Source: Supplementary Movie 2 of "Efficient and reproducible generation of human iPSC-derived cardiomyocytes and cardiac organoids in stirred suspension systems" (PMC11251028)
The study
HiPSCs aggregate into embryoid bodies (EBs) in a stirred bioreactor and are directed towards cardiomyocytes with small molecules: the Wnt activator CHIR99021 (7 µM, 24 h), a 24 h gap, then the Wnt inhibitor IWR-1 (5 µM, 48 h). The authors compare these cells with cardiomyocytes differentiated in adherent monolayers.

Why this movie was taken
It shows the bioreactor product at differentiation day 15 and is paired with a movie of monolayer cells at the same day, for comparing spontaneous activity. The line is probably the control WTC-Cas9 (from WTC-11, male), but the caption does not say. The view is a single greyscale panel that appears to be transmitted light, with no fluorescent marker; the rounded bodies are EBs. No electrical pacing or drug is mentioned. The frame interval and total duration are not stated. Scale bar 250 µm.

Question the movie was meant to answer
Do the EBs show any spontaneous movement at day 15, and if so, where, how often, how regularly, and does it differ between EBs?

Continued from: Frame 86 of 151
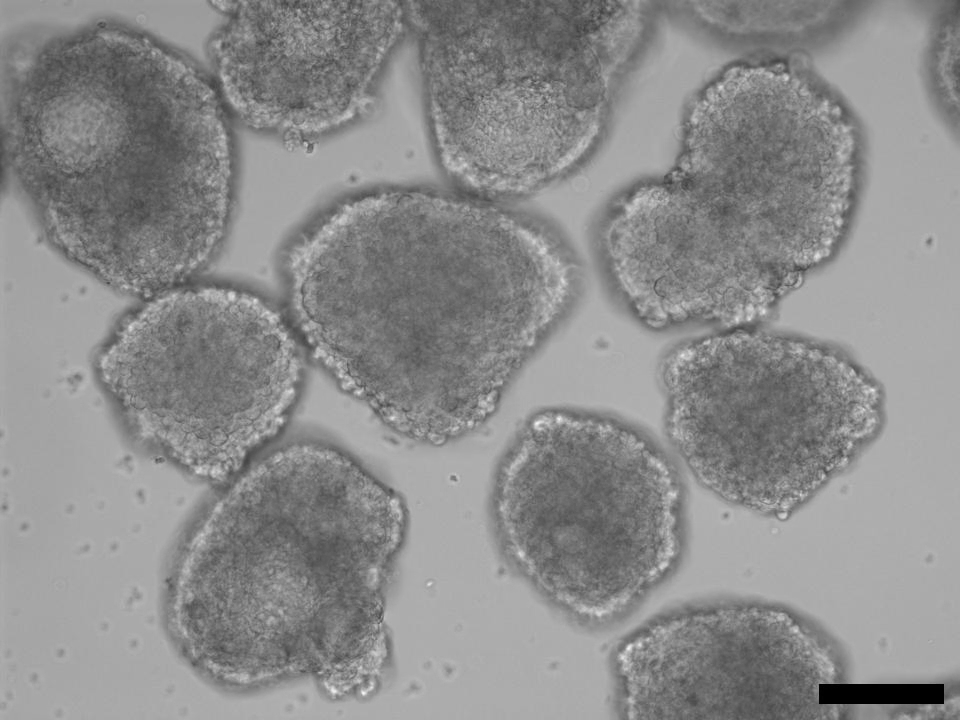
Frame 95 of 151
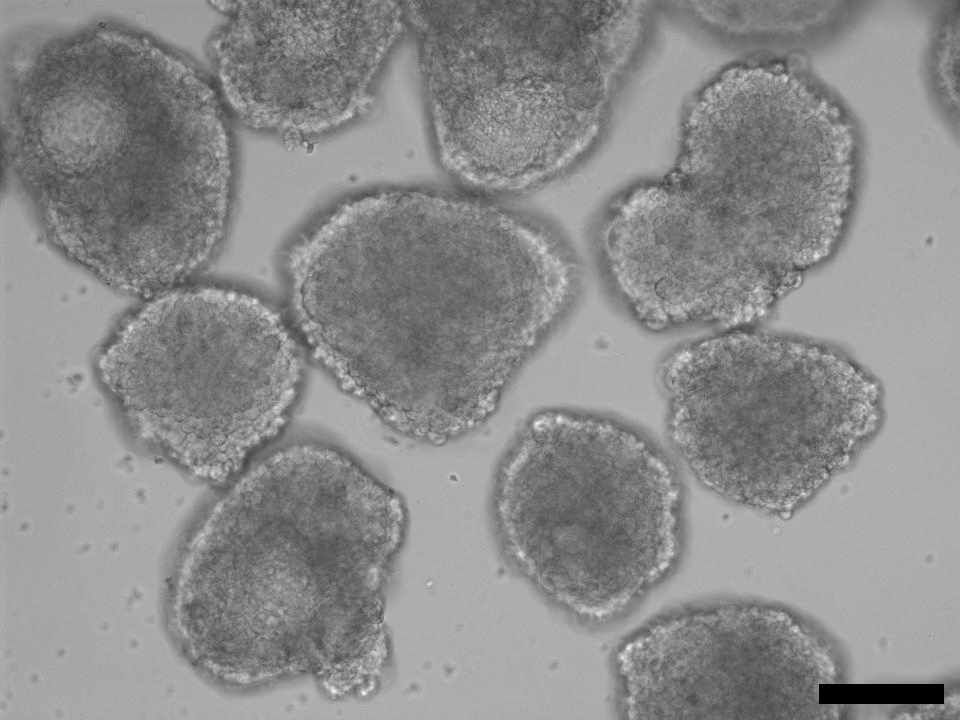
The two-lobed EB holds its second contraction for several frames and then relaxes. It is still fully displaced at frame 91, and by frame 95 the smaller lobe is almost back while the far end of the larger lobe still has 3 to 4 µm to recover. The sequence repeats the one that began at frame 14, with the smaller lobe recovering first. Calcium removal and elastic recoil would restore the shape.

The EB touching it from below also completes a contraction, being most distorted near frame 90 and recovered by about frame 94, and the rounded EB touching the side-lobed one relaxes by about frame 91. From frame 93 the large EB at the upper edge deforms again: its pale zone becomes more sharply defined and its left flank and lower margin shift by about 3 µm. The out-of-focus EB beside it stays still, so this is probably a contraction of the large EB's own tissue, resembling the one near frame 28, about 65 frames earlier. The central and small separate EBs stay quiet, and the phases of the EBs remain unrelated.

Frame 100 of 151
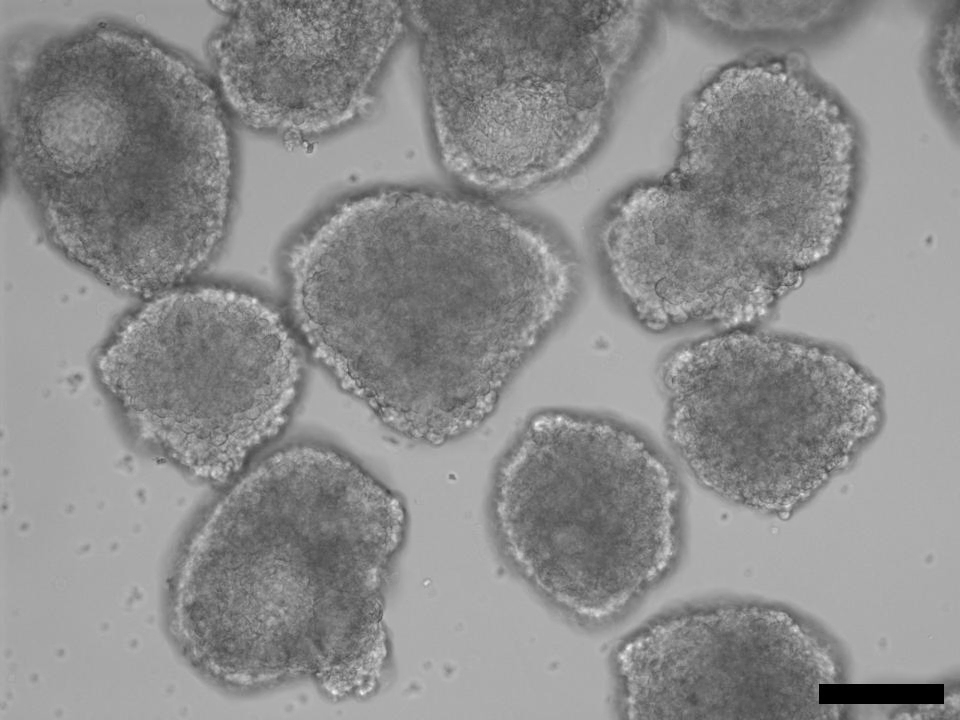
Four EBs start to beat within about four frames. The central EB contracts from about frame 97, its tip and interior again moving in opposite directions, some 41 frames after its last start. The side-lobed EB contracts at frame 98, its lobe and flanks shifting as before, about 60 frames after its previous start. The small separate EB follows at about frame 99: its flanks move away from the two-lobed EB's lower neighbour by about 3 µm and its pale spot fades, as at frame 29, about 70 frames earlier. At frame 100 the out-of-focus EB at the upper edge contracts and begins to pull the large EB beside it, again about 41 frames after the last time.

These EBs began their previous beats at quite different times, so the present cluster is probably a coincidence of separate rhythms. A stage jolt is excluded, because distant debris and several EBs do not move. Each EB repeats its own pattern of deformation, which favours the same patch of cardiomyocytes being recruited each time. The two-lobed EB completes its relaxation and rests.

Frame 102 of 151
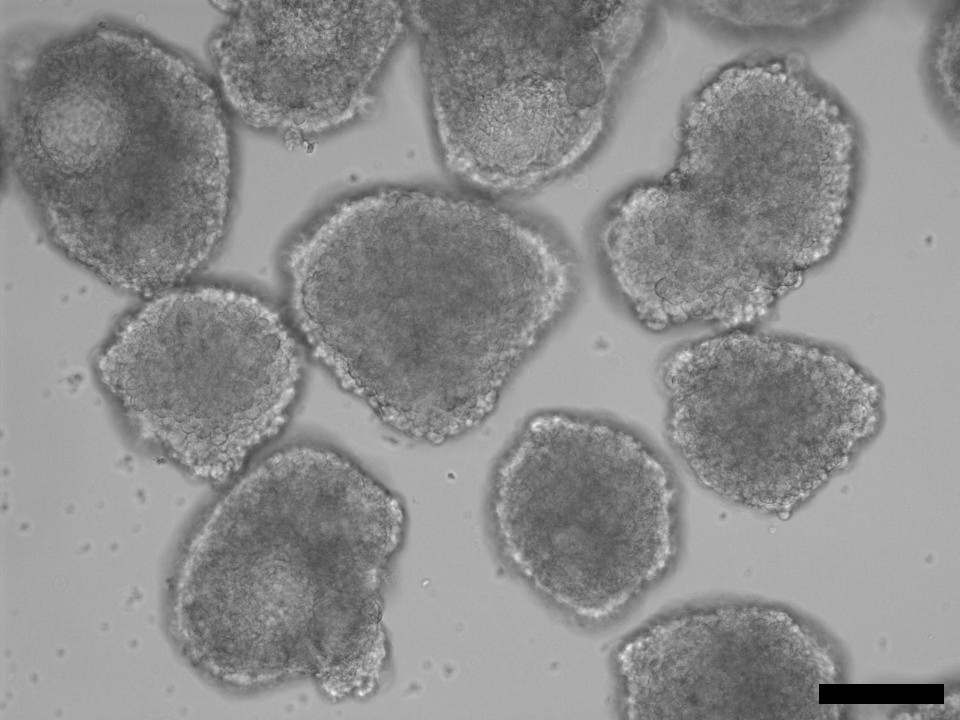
The small separate EB is still contracting, not relaxing: between frames 100 and 102 its flanks move from about 3 to about 7 µm from their resting position, away from the two-lobed EB's lower neighbour, and its pale spot remains faint. Loose particles near it begin to follow, probably because it drags fluid. The repeat of the slow, rocking movement first seen from frame 29 makes a recurring off-centre pull by the same cardiomyocytes more likely than a chance roll.

The side-lobed and central EBs stay contracted, and the large EB at the upper edge swings further as its out-of-focus neighbour shortens. At about frame 102 the EB with the round pale zone joins them, its interior starting to twist as it did at frame 49, about 53 frames earlier. Five EBs and the out-of-focus one are now deformed together, yet the two-lobed EB, its lower neighbour and the EB cut by the lower edge are still. The overlap therefore reflects chance alignment of separate rhythms rather than a signal reaching the whole dish.

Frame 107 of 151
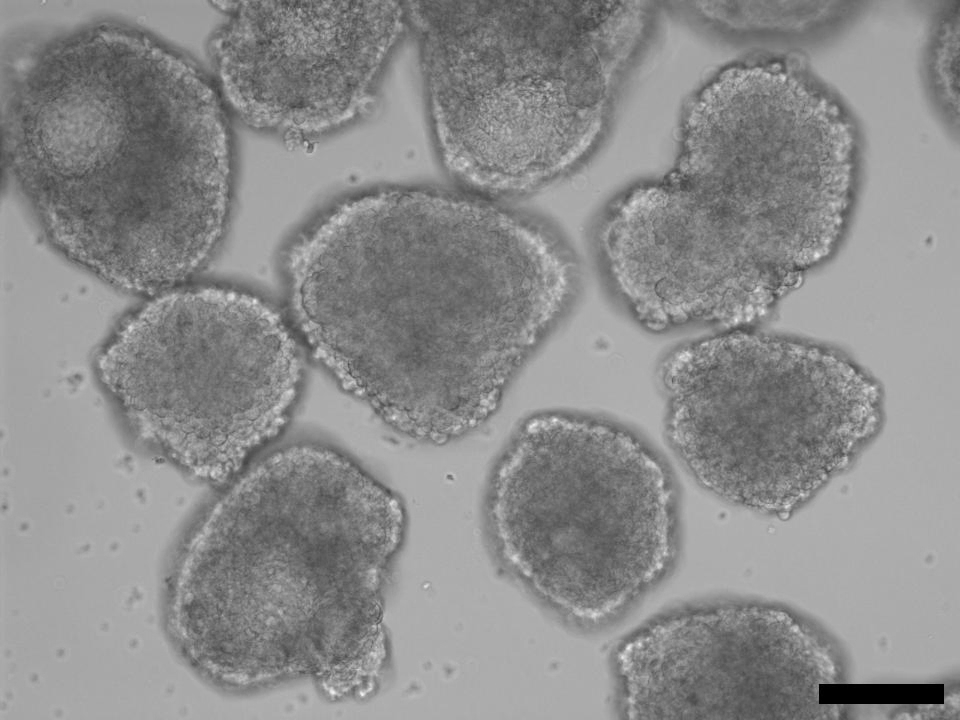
The small separate EB reaches the peak of its second contraction. Its flanks lie about 12 µm from rest at frame 107, the same distance as at frame 39, and its pale spot has become distinct only as the aggregate rocks to its furthest position. It has therefore not yet relaxed. Equal excursions in the two beats suggest that the same mass of cardiomyocytes was recruited.

The EB with the round pale zone is fully contracted, its tissue twisted and shortened by several micrometres. The side-lobed and central EBs hold their contractions and begin to ease toward the end of the interval. The out-of-focus EB at the upper edge starts to relax by frame 107, and the large EB beside it swings back with it, again within the same frame, which supports a mechanical pull between them. The recording repeats a frame here, so these times are uncertain by about one frame. The two-lobed EB, its lower neighbour and the EB cut by the lower edge remain at rest.

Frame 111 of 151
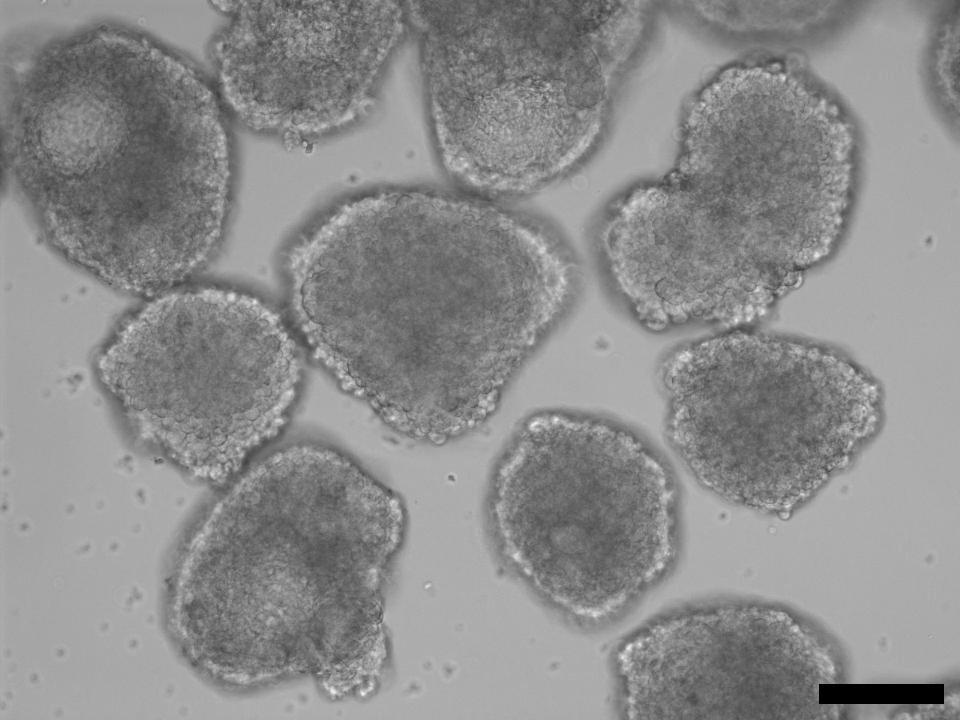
Several EBs relax within a few frames. The central and side-lobed EBs return to their resting shapes by about frame 109, and the large EB at the upper edge settles back with its out-of-focus neighbour. The small separate EB also starts to recoil: its flanks move from about 12 to about 9 µm from rest between frames 107 and 111, back toward the two-lobed EB's lower neighbour. Its slow return, like its slow rise, fits gradual relaxation combined with an unanchored aggregate rocking back.

The EB with the round pale zone starts to recoil near frame 110. At about frame 109 the smaller EB touching it at the upper edge contracts, about seven frames after its neighbour began and some 52 frames after its own previous start. Near frame 57 it also started about eight frames after that neighbour. A similar delay twice is compatible with slow or mechanical transmission across their contact, but two EBs with nearly equal rhythms would also keep such a delay by chance. The two-lobed EB remains at rest.

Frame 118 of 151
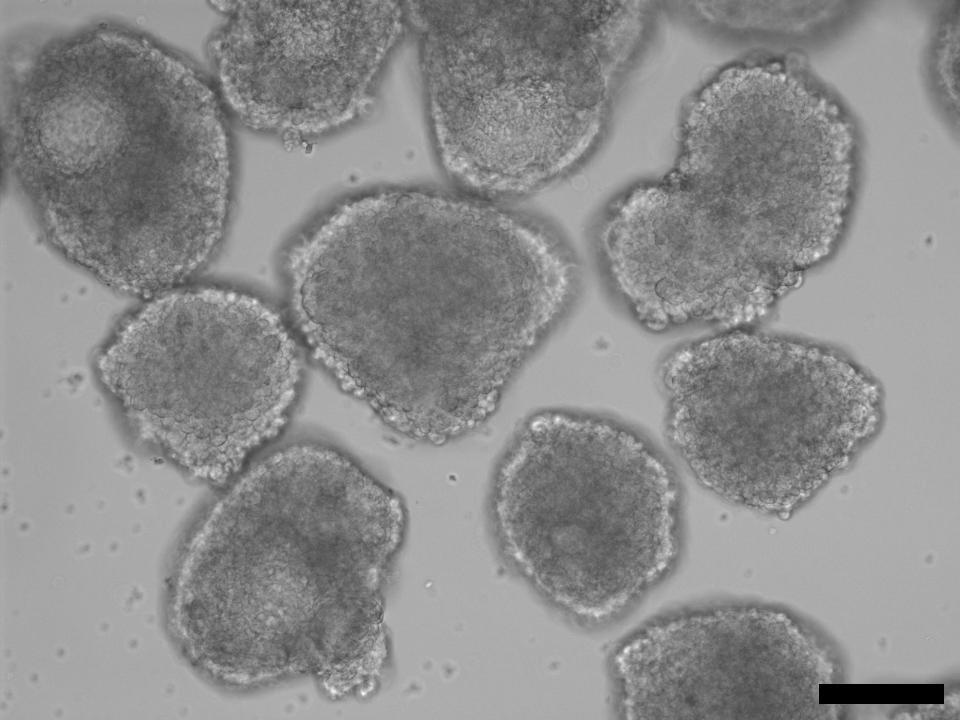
The small separate EB continues to return after its second contraction. Its flanks move from about 9 to about 4 µm from rest, toward the two-lobed EB's lower neighbour, and loose particles near it move back too. This is the return stroke of a reversible displacement, not a new settling. The EB with the round pale zone has recoiled by about frame 113, and the smaller EB touching it by about frame 118, so both complete another contract-and-relax cycle.

At frame 116 the EB cut by the lower edge starts its third contraction, 47 frames after the second, which itself came 47 frames after the first. Equal intervals show that at least one EB keeps a steady rhythm, as expected if a stable group of pacemaker cells drives well-coupled tissue. Its neighbour, the small separate EB, is unaffected and keeps moving back. The side-lobed EB is at rest, 20 frames after the start of its second contraction. The two-lobed and central EBs also rest, and their stillness here is a pause between beats, since both have contracted before.

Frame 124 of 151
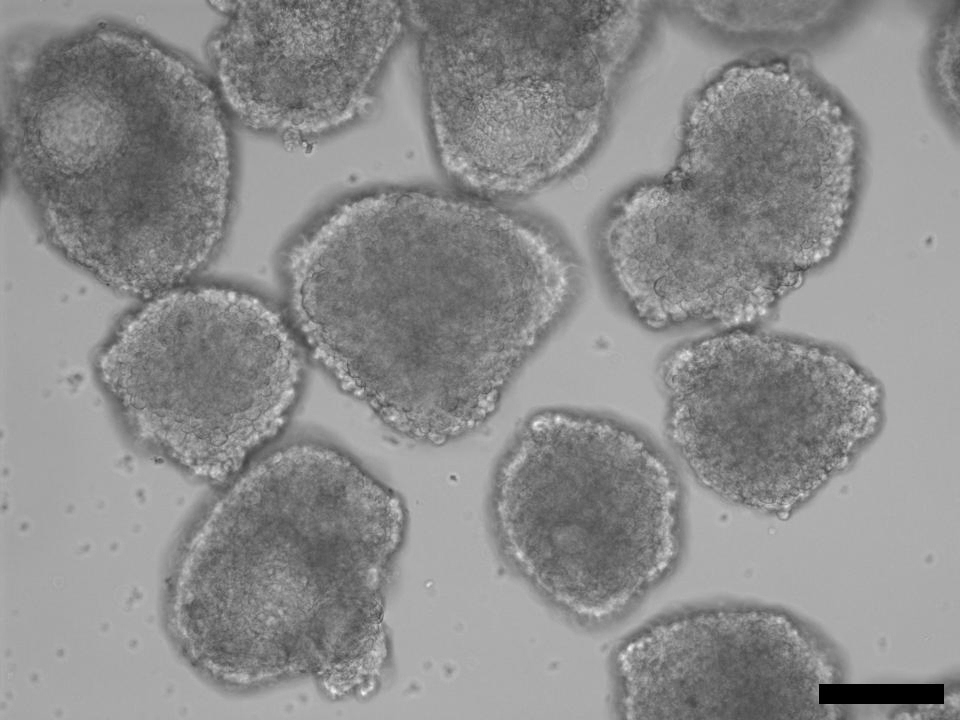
The two-lobed EB starts a third contraction at frame 123. By frame 124 the far end of its larger lobe has swung more than 6 µm and the smaller lobe has moved inward by 3 to 4 µm, the same pattern as at frames 14 and 85. The tissue recruited is therefore the same, but the interval is now about 38 frames instead of about 70. No smaller deformation appeared between the first two beats, so a visible weak beat does not explain the longer gap. Its pacemaker cells may fire irregularly, or an impulse may sometimes fail to spread through the aggregate.

Other EBs are more regular. The rounded EB touching the side-lobed one contracts weakly again at about frame 120, about 40 frames after its last start. The EB cut by the lower edge reaches its greatest shortening at about frame 123, as in its earlier beats. The EB below the two-lobed one turns slightly with it but does not yet deform, so at this moment it is being tugged. The central and small separate EBs do not contract.

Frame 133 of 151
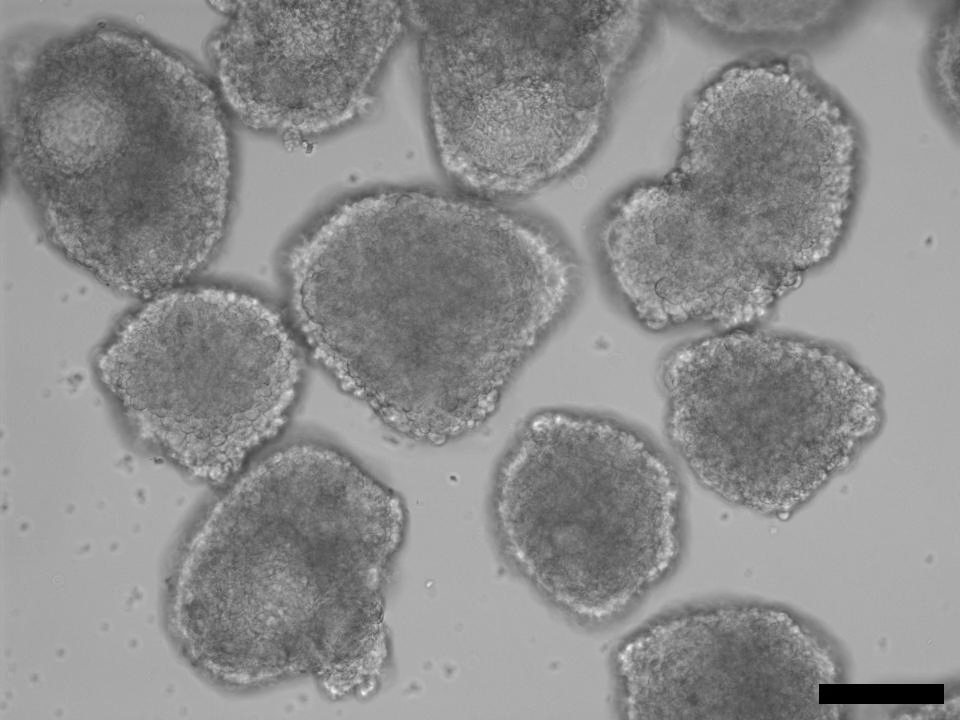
The two-lobed EB stays contracted to about frame 131 and then starts to recoil; at frame 133 the smaller lobe is mostly back, while the far end of the larger lobe is still about 5 µm from rest. The EB touching it from below begins a contraction of its own at about frame 128, deforming across its tapered tip, 45 frames after its previous start and 45 frames more than the one before. This steady interval, unlike the uneven one of the two-lobed EB, shows that the lower EB is not simply pulled. It started five frames after its neighbour here and slightly before it near frame 83, so neither drives the other consistently.

The EB cut by the lower edge recoils by about frame 128, and the rounded EB touching the side-lobed one by about frame 130. The small separate EB only creeps back the last few micrometres, and its pale spot and internal texture do not change as they did in its two beats, so it is not contracting now. Relaxation in all of these probably reflects calcium removal and elastic recoil.

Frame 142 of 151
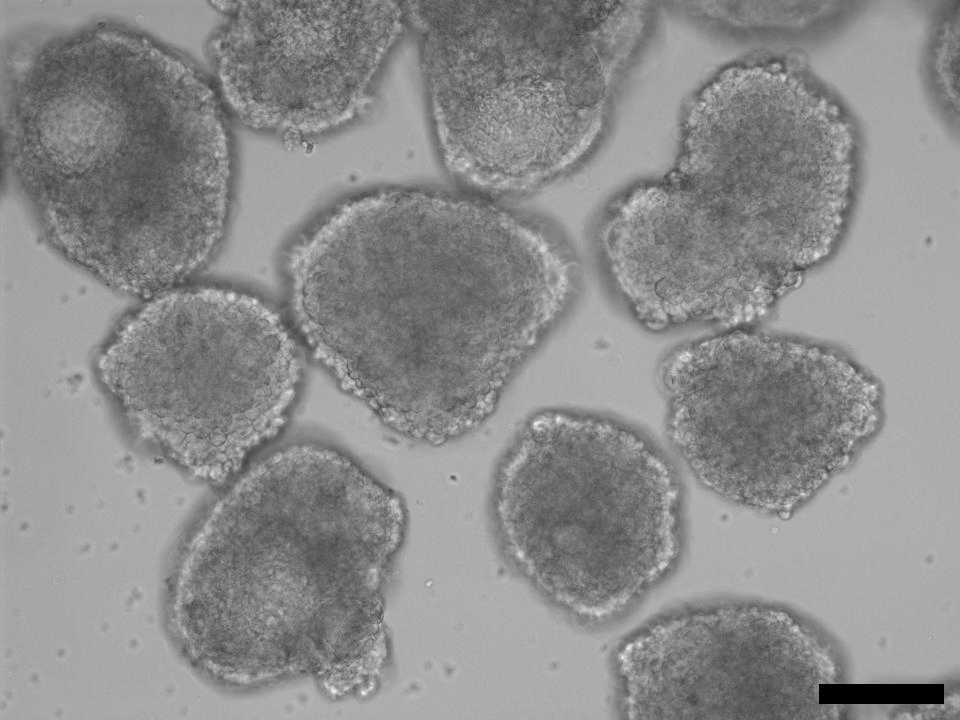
The central EB begins its third contraction at about frame 141. Its tip and interior again move in opposite directions by about 2 µm, and the corner facing the two-lobed EB shifts by nearly 4 µm. It started about 41 and then 43 frames after its earlier beats, so once active it has kept a fairly steady rhythm. At frames 140 and 141 the out-of-focus EB at the upper edge contracts as well, and the large EB beside it swings toward it as at frames 19, 59 and 100. Intervals near 41 frames make this one of the most regular EBs. The central EB touches the large one, but at frame 19 it stayed at rest while the large one swung, so the pull alone does not trigger it.

The two-lobed EB is back at rest by about frame 136. The EB below it is most distorted at about frame 136 and recovers by about frame 139. The small separate EB shows no third contraction: its flanks stay within about 2 µm of rest and its pale spot is unchanged.

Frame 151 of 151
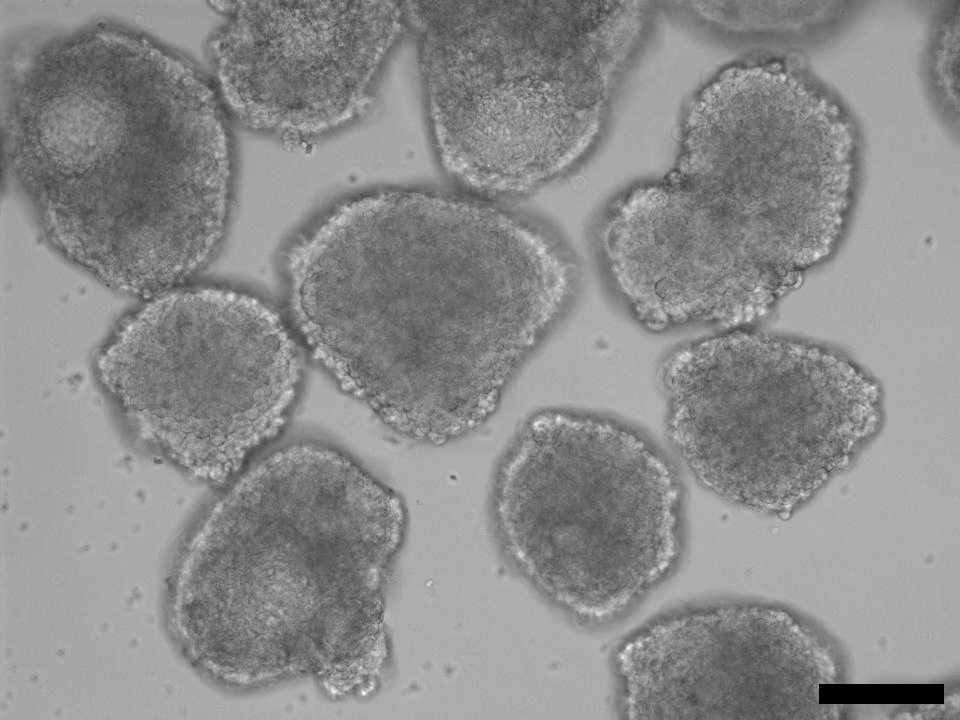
The movie ends as the last contractions relax. The out-of-focus EB at the upper edge and the large EB beside it hold their displacement to about frame 147 and swing back over the next few frames, and the central EB recoils at the same time, not quite settled at frame 151. Every other EB is between beats. The small separate EB lies within about 2 µm of its starting position, so its large displacements were fully reversible.

Over the whole movie, every EB that can be followed contracts at least twice. Several keep a steady interval: about 40 frames in the rounded EB touching the side-lobed one and in the out-of-focus EB, 41 to 43 in the central EB once it starts, 45 in the EB below the two-lobed one, and 47 in the EB cut by the lower edge. The two-lobed EB is uneven, at about 70 and then 38 frames. The side-lobed and small separate EBs beat only twice, about 60 and 70 frames apart. Rhythms this different within one dish point to pacemaking within each EB, but no beating rate follows without a frame interval.

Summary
Each EB is an aggregate in which immature cardiomyocytes probably depolarise spontaneously, raise calcium and shorten, then recoil as calcium is cleared. Every EB that can be followed moves reversibly at least twice, usually by 2 to 8 µm for about ten frames, with long pauses between. The two-lobed EB contracts in both lobes, from about frames 14, 85 and 123, and its lower neighbour from about 38, 83 and 128. The central EB contracts from about 56, 97 and 141, the side-lobed EB from 38 and 98, and the EB cut by the lower edge from 22, 69 and 116.

The small separate EB moves from about frames 29 and 99. Its flanks travel about 12 µm, peaking near frames 39 and 107, and then drift back; there is no third beat. Distant debris does not move, so stage drift is excluded.

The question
Yes: spontaneous movement is widespread, and probably contraction, although calcium and cardiac identity are unseen. Each EB deforms in its own repeatable pattern and at its own interval, from about 40 to 70 frames. Several are regular, such as 47 and 47 frames in the lower-edge EB and 45 and 45 in the two-lobed EB's lower neighbour. The two-lobed EB is not (about 70, then 38). EBs are mostly out of phase. In the paired monolayer movie, many regions also beat repeatedly, with periods differing across the sheet. Rates cannot be given or compared without frame intervals, and a few repeated frames make onsets uncertain by about a frame.

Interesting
First, the small separate EB rises and recovers far more slowly than the others, carrying nearby particles with it. Slow relaxation or rocking of an unanchored aggregate could explain this. Calcium imaging with and without the myosin inhibitor blebbistatin would separate them.

Second, the two-lobed EB skips about half its possible beats early on, with no weaker movement in the gap. Irregular pacemaking or failed spread are both possible; voltage imaging would decide. Confidence in the gap is high, in its cause low.

Third, contact has different consequences. The large upper-edge EB swings in the same frame as its out-of-focus neighbour four times, probably a passive pull. The smaller upper-edge EB starts seven or eight frames after the EB with the round pale zone in two beats, whereas the two-lobed EB and its lower neighbour keep separate rhythms. In other work, hiPSC cardiac spheroids without direct contact could synchronise mechanically under compression (PMC8313529). Longer recordings with a gap-junction blocker, then separation of pairs, would test coupling.

